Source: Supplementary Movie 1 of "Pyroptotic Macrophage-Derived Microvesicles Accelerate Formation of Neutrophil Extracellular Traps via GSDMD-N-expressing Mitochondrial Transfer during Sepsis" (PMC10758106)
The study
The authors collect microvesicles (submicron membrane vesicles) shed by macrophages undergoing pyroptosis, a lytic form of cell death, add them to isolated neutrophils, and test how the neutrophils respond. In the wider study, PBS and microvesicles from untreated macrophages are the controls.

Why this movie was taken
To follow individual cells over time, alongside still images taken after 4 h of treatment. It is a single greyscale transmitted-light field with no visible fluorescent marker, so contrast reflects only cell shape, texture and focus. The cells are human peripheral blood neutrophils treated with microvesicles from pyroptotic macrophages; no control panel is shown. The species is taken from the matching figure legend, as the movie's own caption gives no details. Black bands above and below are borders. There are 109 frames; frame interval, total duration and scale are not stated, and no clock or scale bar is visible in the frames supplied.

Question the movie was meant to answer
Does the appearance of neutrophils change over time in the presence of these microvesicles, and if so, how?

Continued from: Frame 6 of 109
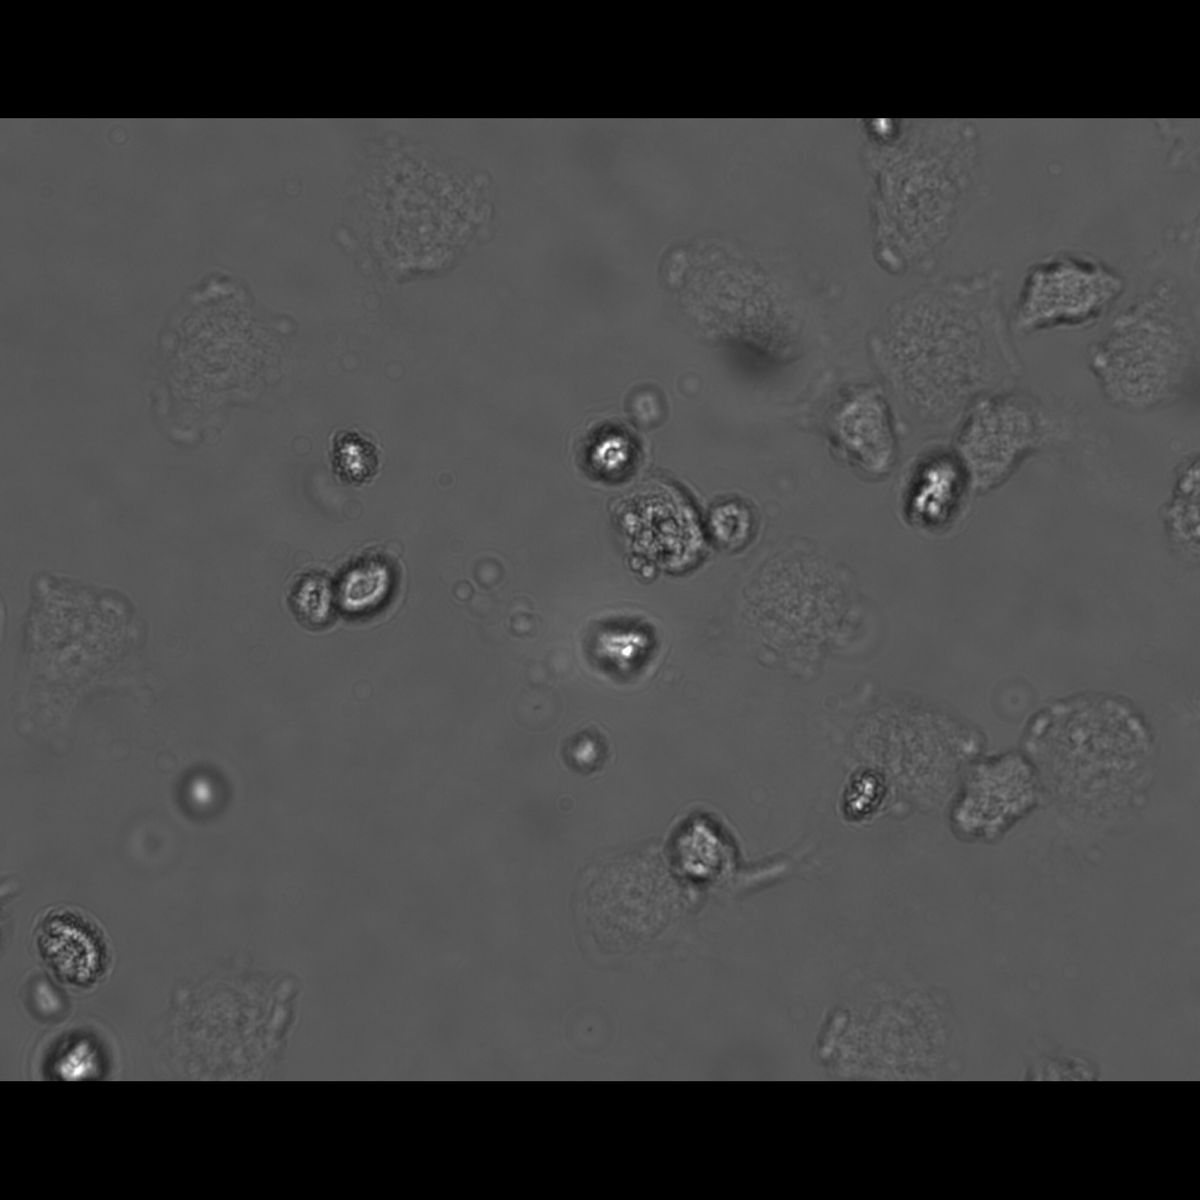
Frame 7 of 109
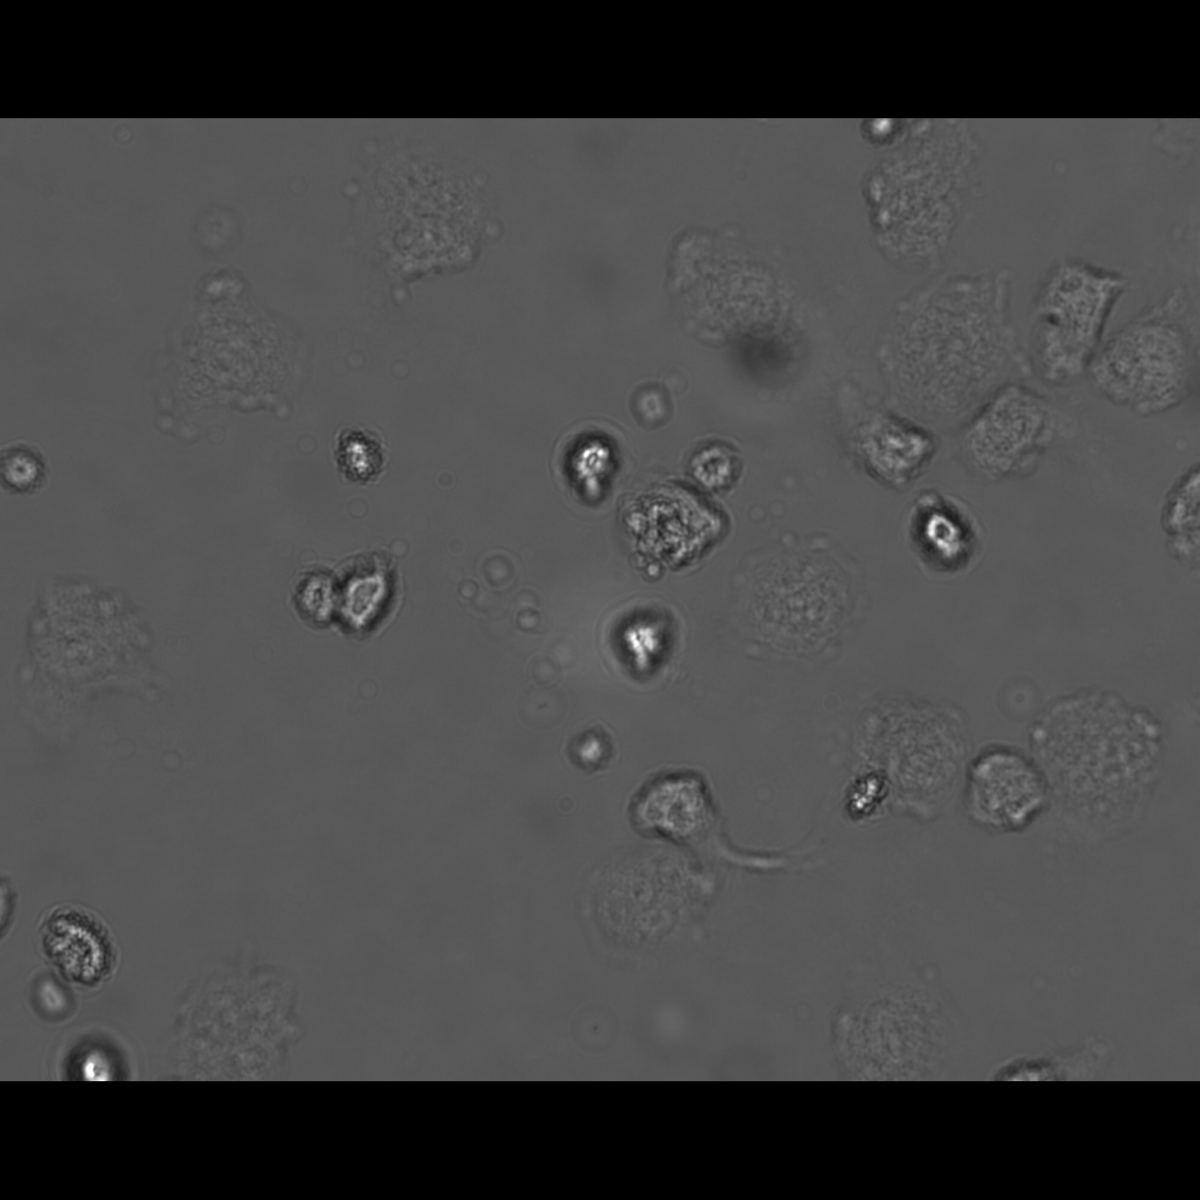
Crawling continues, and the low neutrophil now shows it most clearly. Its body has moved off the flat neighbour and broadened at a new front, while the tail has lengthened and bent into a curve. Actin is probably advancing the front while a still-adherent uropod is being stretched, so release of the rear lags behind. The neighbour keeps its outline, which suggests the contact was passing.

Near the centre right, the refractile cell has separated from its partner, making that contact brief too, and carries a small knob at one end, perhaps a uropod. The thick cell beside them has shifted again, leaving a thin veil behind. The knobbly cluster has drawn its smooth side into a blunt point, strengthening the case that it contains a living, protrusive cell.

Spreading remains reversible: the wedge-shaped cell between two flat cells has rounded up, whereas the angular upper-right cell has spread toward its neighbour. The thinnest cells mostly hold position with softer margins. No lysis or NET release is evident.

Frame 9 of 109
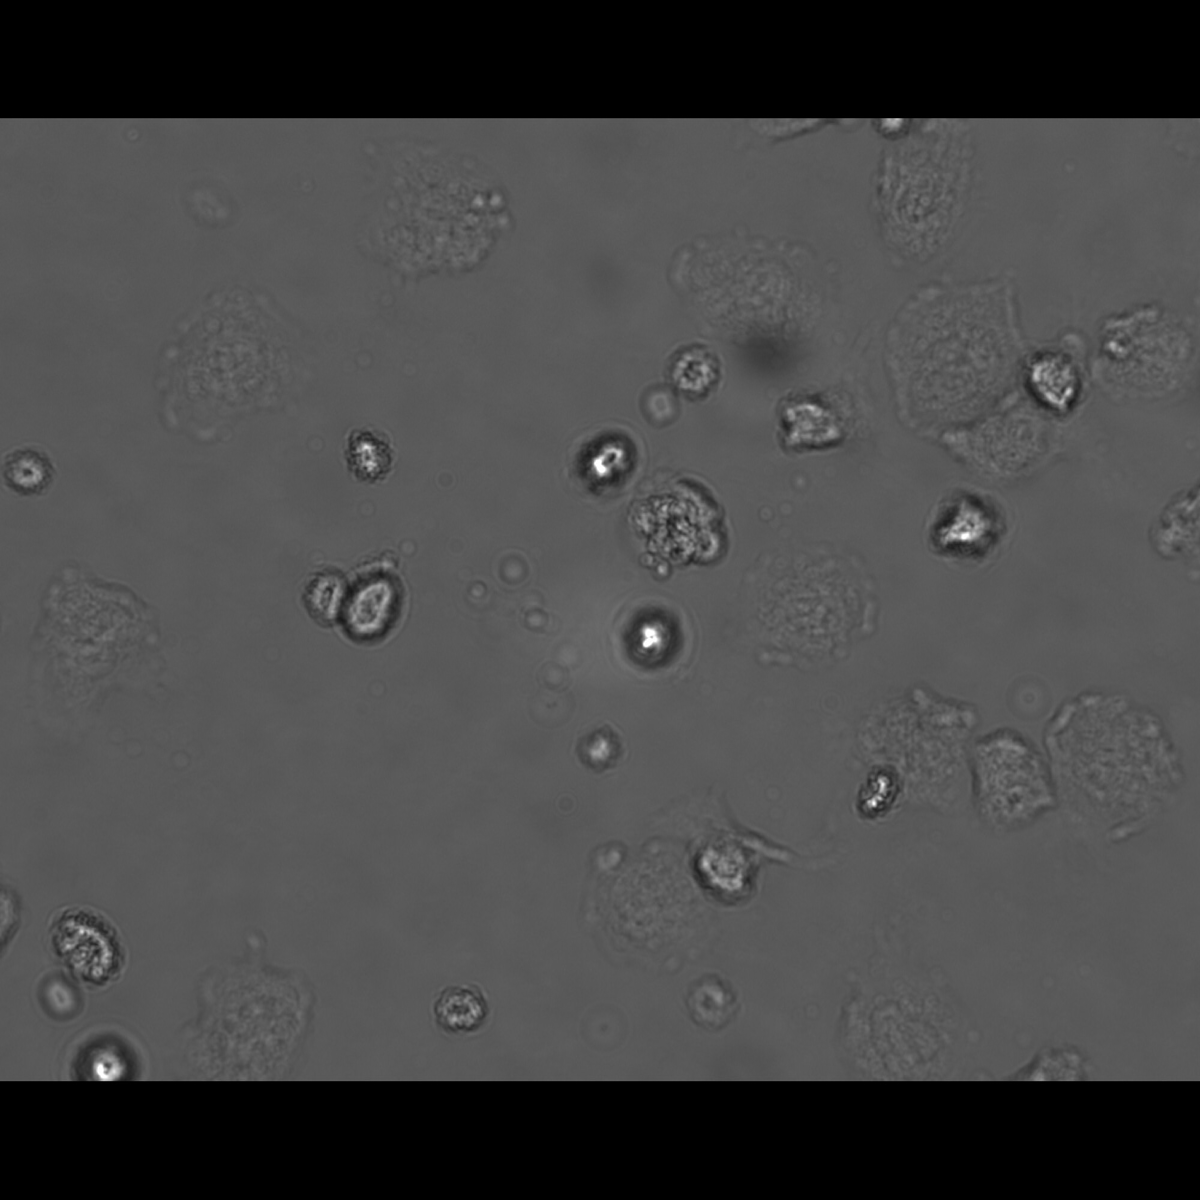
The low neutrophil has reversed rather than advanced. It first contracted into a compact body, leaving its tail strands behind, then moved back beside their base, onto the edge of its flat neighbour. The tail probably remained an adhesive anchor, so this corrects my reading of that contact as passing.

The angular upper-right cell rounded up quickly and stayed compact, probably by losing adhesion and contracting its cortex. Near the centre right, by contrast, a thick cell moves steadily away from the flat group, trailing a thin veil, as expected of actin-driven crawling.

More flat cells now look alive. The rounded cell between two of them has spread again, one neighbour pushes out lobes, and the other gains a firmer, ridged margin. The knobbly cluster has replaced its point with smooth folds. Two round cells newly in view have probably settled from the medium. I see no lysis or NET release.

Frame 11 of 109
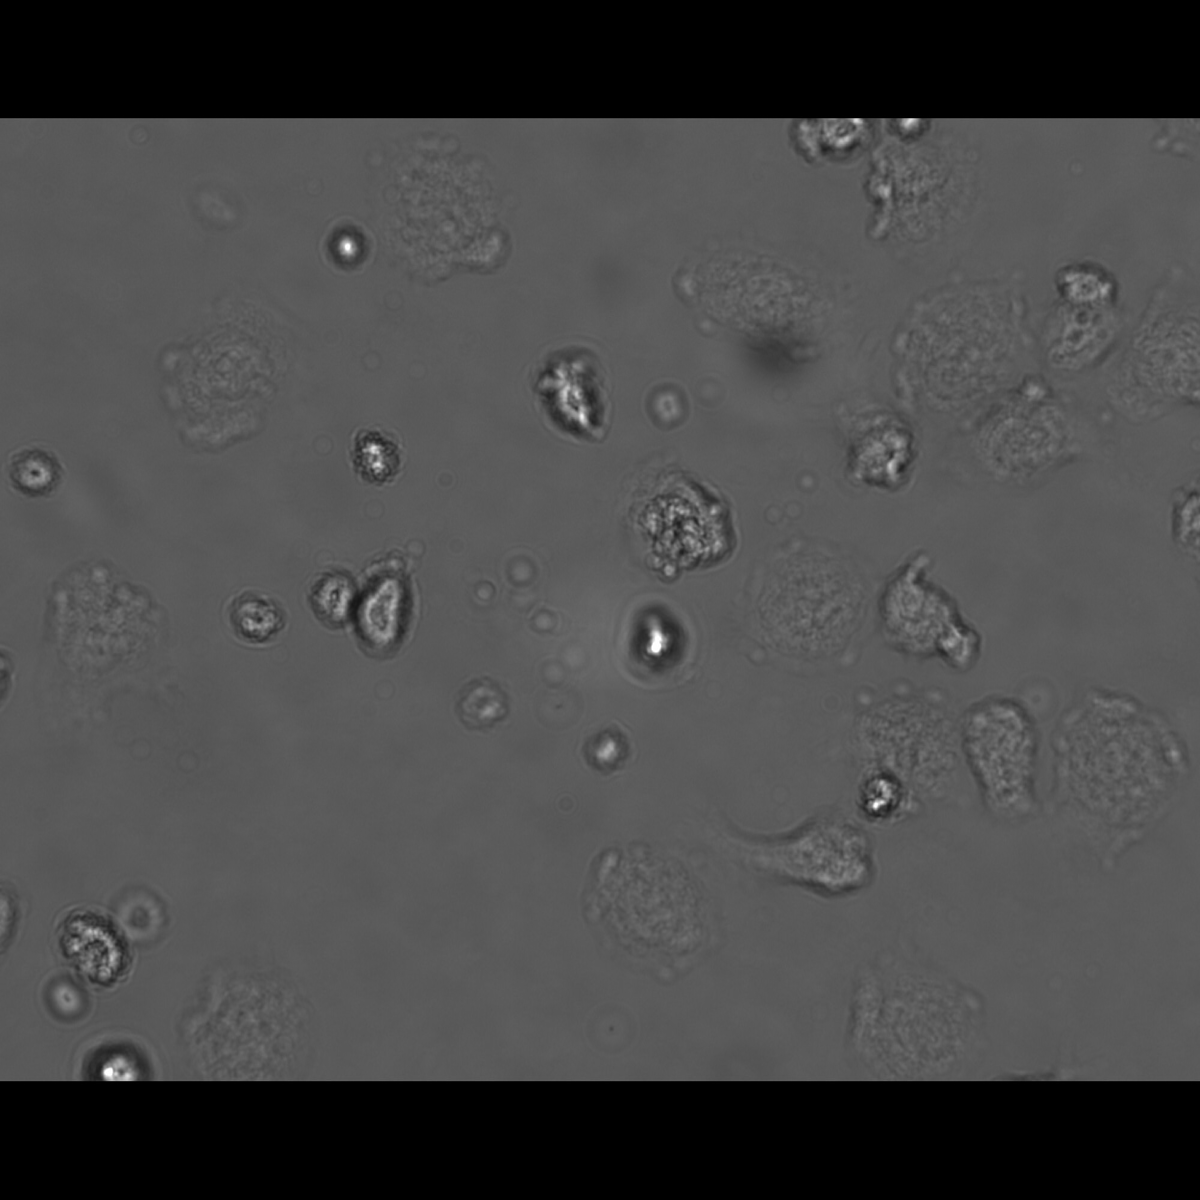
Neutrophils are reversing polarity: they release old attachments and rebuild a front elsewhere. The low neutrophil pulls off its flat neighbour, briefly arches, then becomes a broad fan with a tapered tail pointing back the way it came. Its earlier tail had pointed toward the new direction of travel, so actin and myosin were probably redistributed and the tail was only a temporary anchor. The neighbour keeps its outline, showing no obvious damage from contact.

Near the centre right, the thick cell thins, then gathers again closer to the flat group, with its veil now on the opposite side. Its earlier departure was therefore not sustained, and no consistent direction suggests chemotaxis yet. The rounded upper-right cell widens, moves and flattens with two projections, so its rounding was reversible. The refractile cell above the knobbly cluster also elongates and migrates.

The thinnest cells mostly keep their footprints, so their viability remains uncertain. Isolated round cells change position abruptly, probably drifting while unattached. No lysis or NET release is evident.

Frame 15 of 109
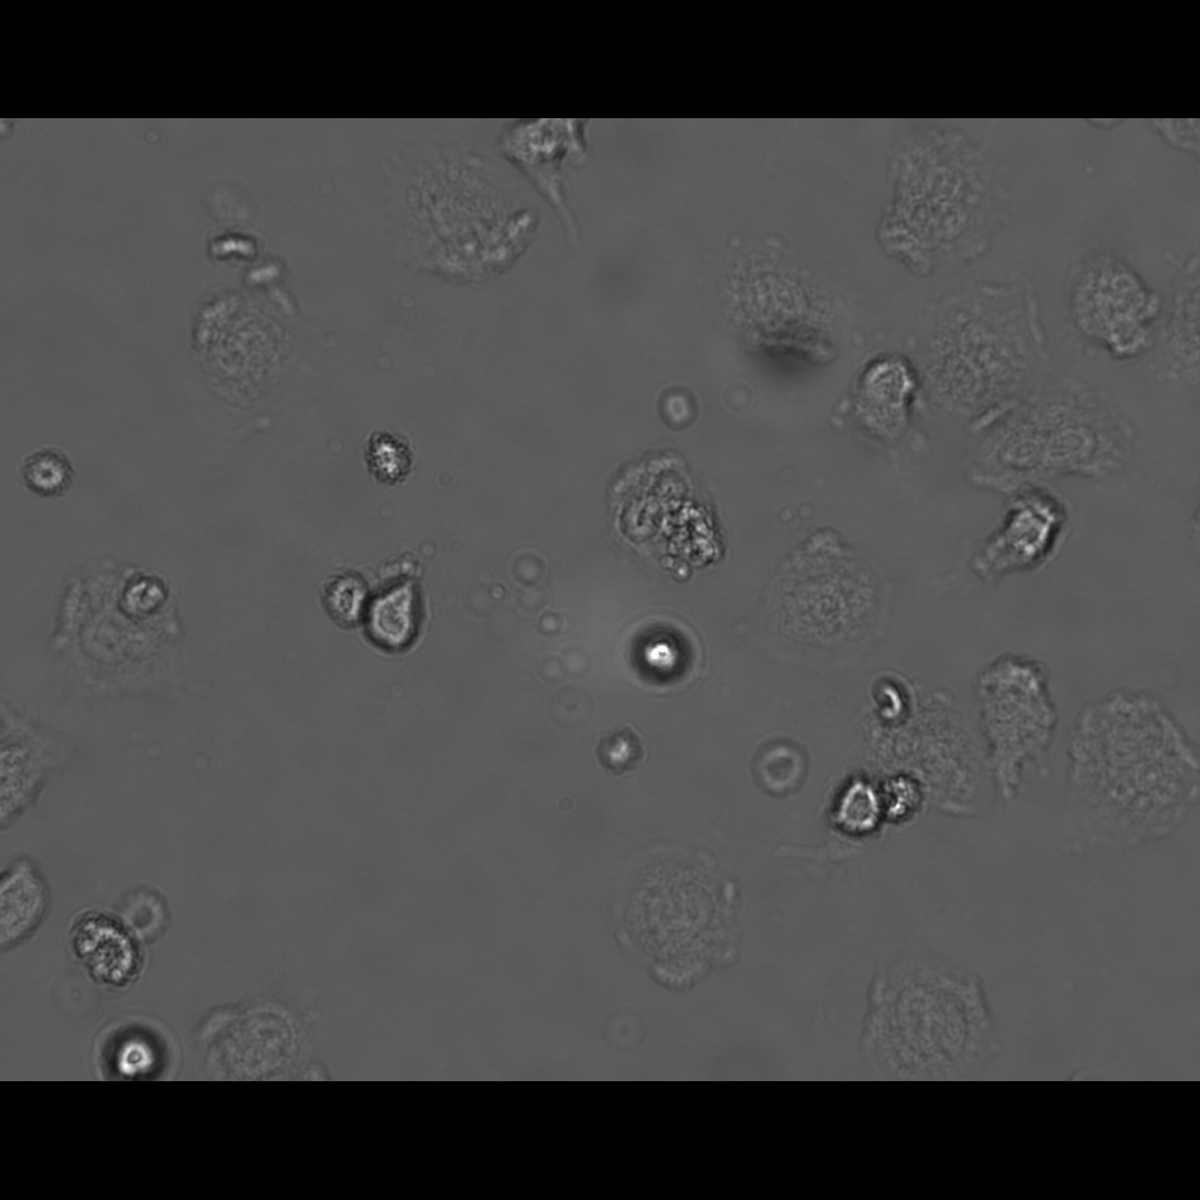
Some neutrophils now sustain directional crawling instead of merely reversing. The refractile cell above the knobbly cluster broadens, then travels steadily away and develops a long tail pointing back along its path, a coherent actin-rich front and contractile uropod. Near the centre right, a formerly compact, refractile cell that had flattened by frame 11 also crawls: between frames 12 and 15 it covers about one rounded-cell diameter toward the flat group, with a tapering veil behind. The thick cell beside that group does not leave; it stretches along the group's edge and regathers there. These differing courses do not establish a shared chemotactic cue.

The low neutrophil instead rounds up, leaves faint tail strands, stretches toward the small refractile body and contracts against it. This could be adhesion or sampling; no engulfment is visible.

The knobbly cluster now resolves into a smoother, lobed cell that has shifted to one side of a persistently granular mass. It is probably a living cell attached to debris or a dying neighbour.

The tall flat cell narrows into a tail at one end, and its neighbour toward the knobbly cluster grows a marginal knob, but most thin cells keep their footprint. No lysis or NET release is evident.

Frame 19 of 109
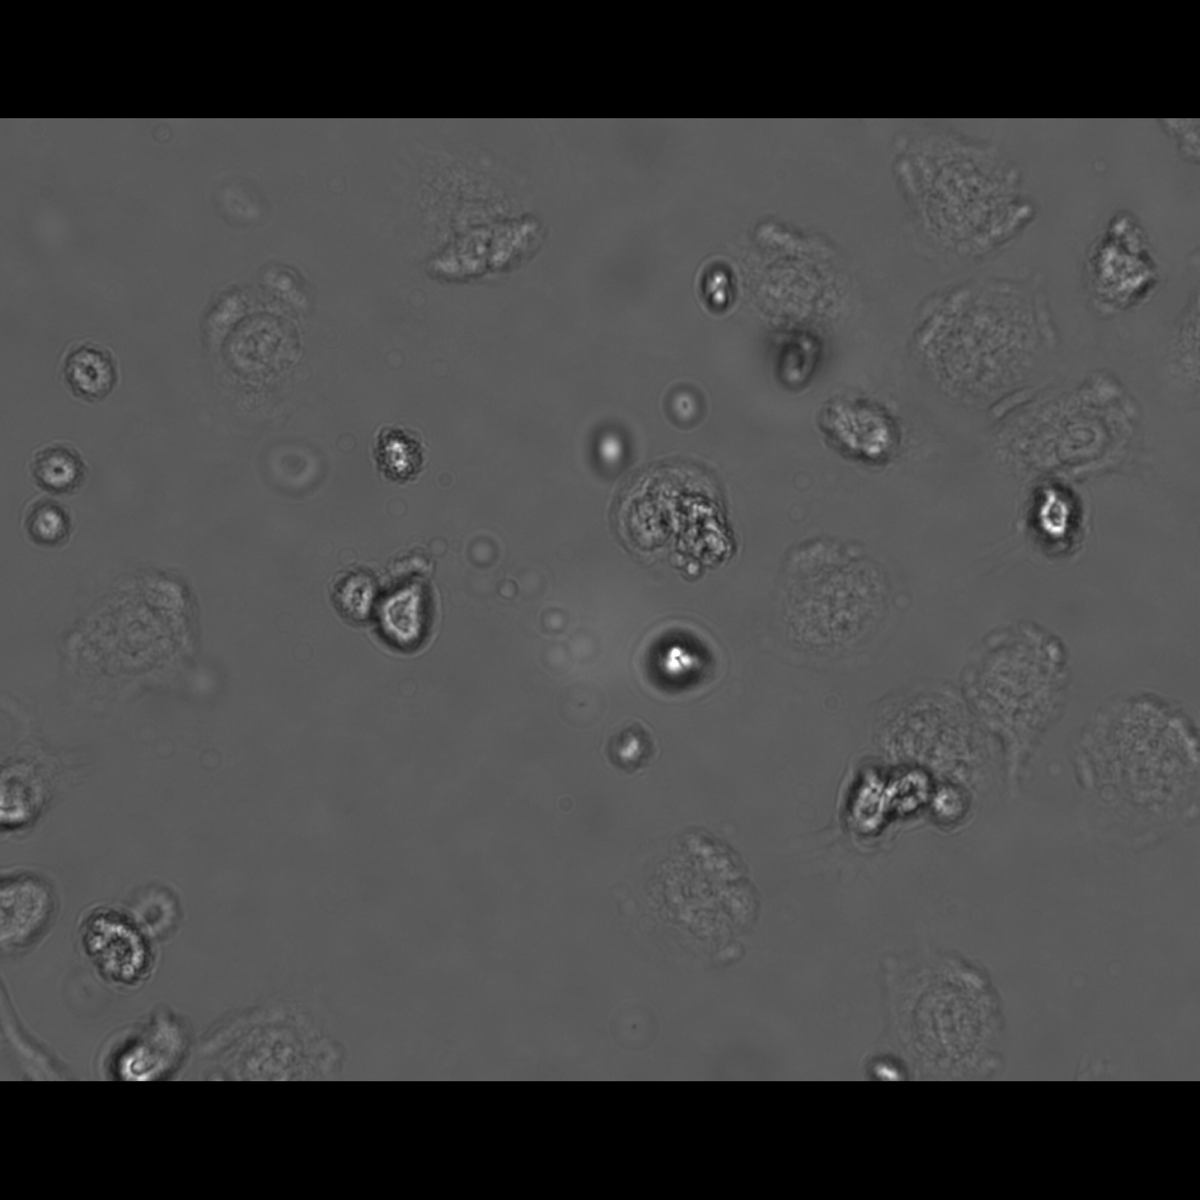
Polarised movement is reaching more of the flattened neutrophils, so more of them are evidently alive. The tall flat cell keeps its tail while its opposite end broadens and advances, a slow crawl with a lasting front and rear. The flat cell low in the field narrows and shifts its lobes to the opposite margin, suggesting redistributed protrusion.

Thick cells remain less persistent. One advances with a thin tail, sharpens into a wedge, then turns back and becomes oval; the other ruffles, flattens, and rounds up, leaving retraction fibres.

Within the knobbly cluster, the smooth-margined cell spreads its rim partly around the granular mass. This could be early phagocytosis or spreading beneath it; internalisation is not shown. The low neutrophil still hugs its small refractile neighbour.

Small ring- or dumbbell-shaped bodies jump and tumble, so some are probably contaminating red cells, qualifying earlier notes that treated mobile round bodies as neutrophils. No lysis or NET release is evident.

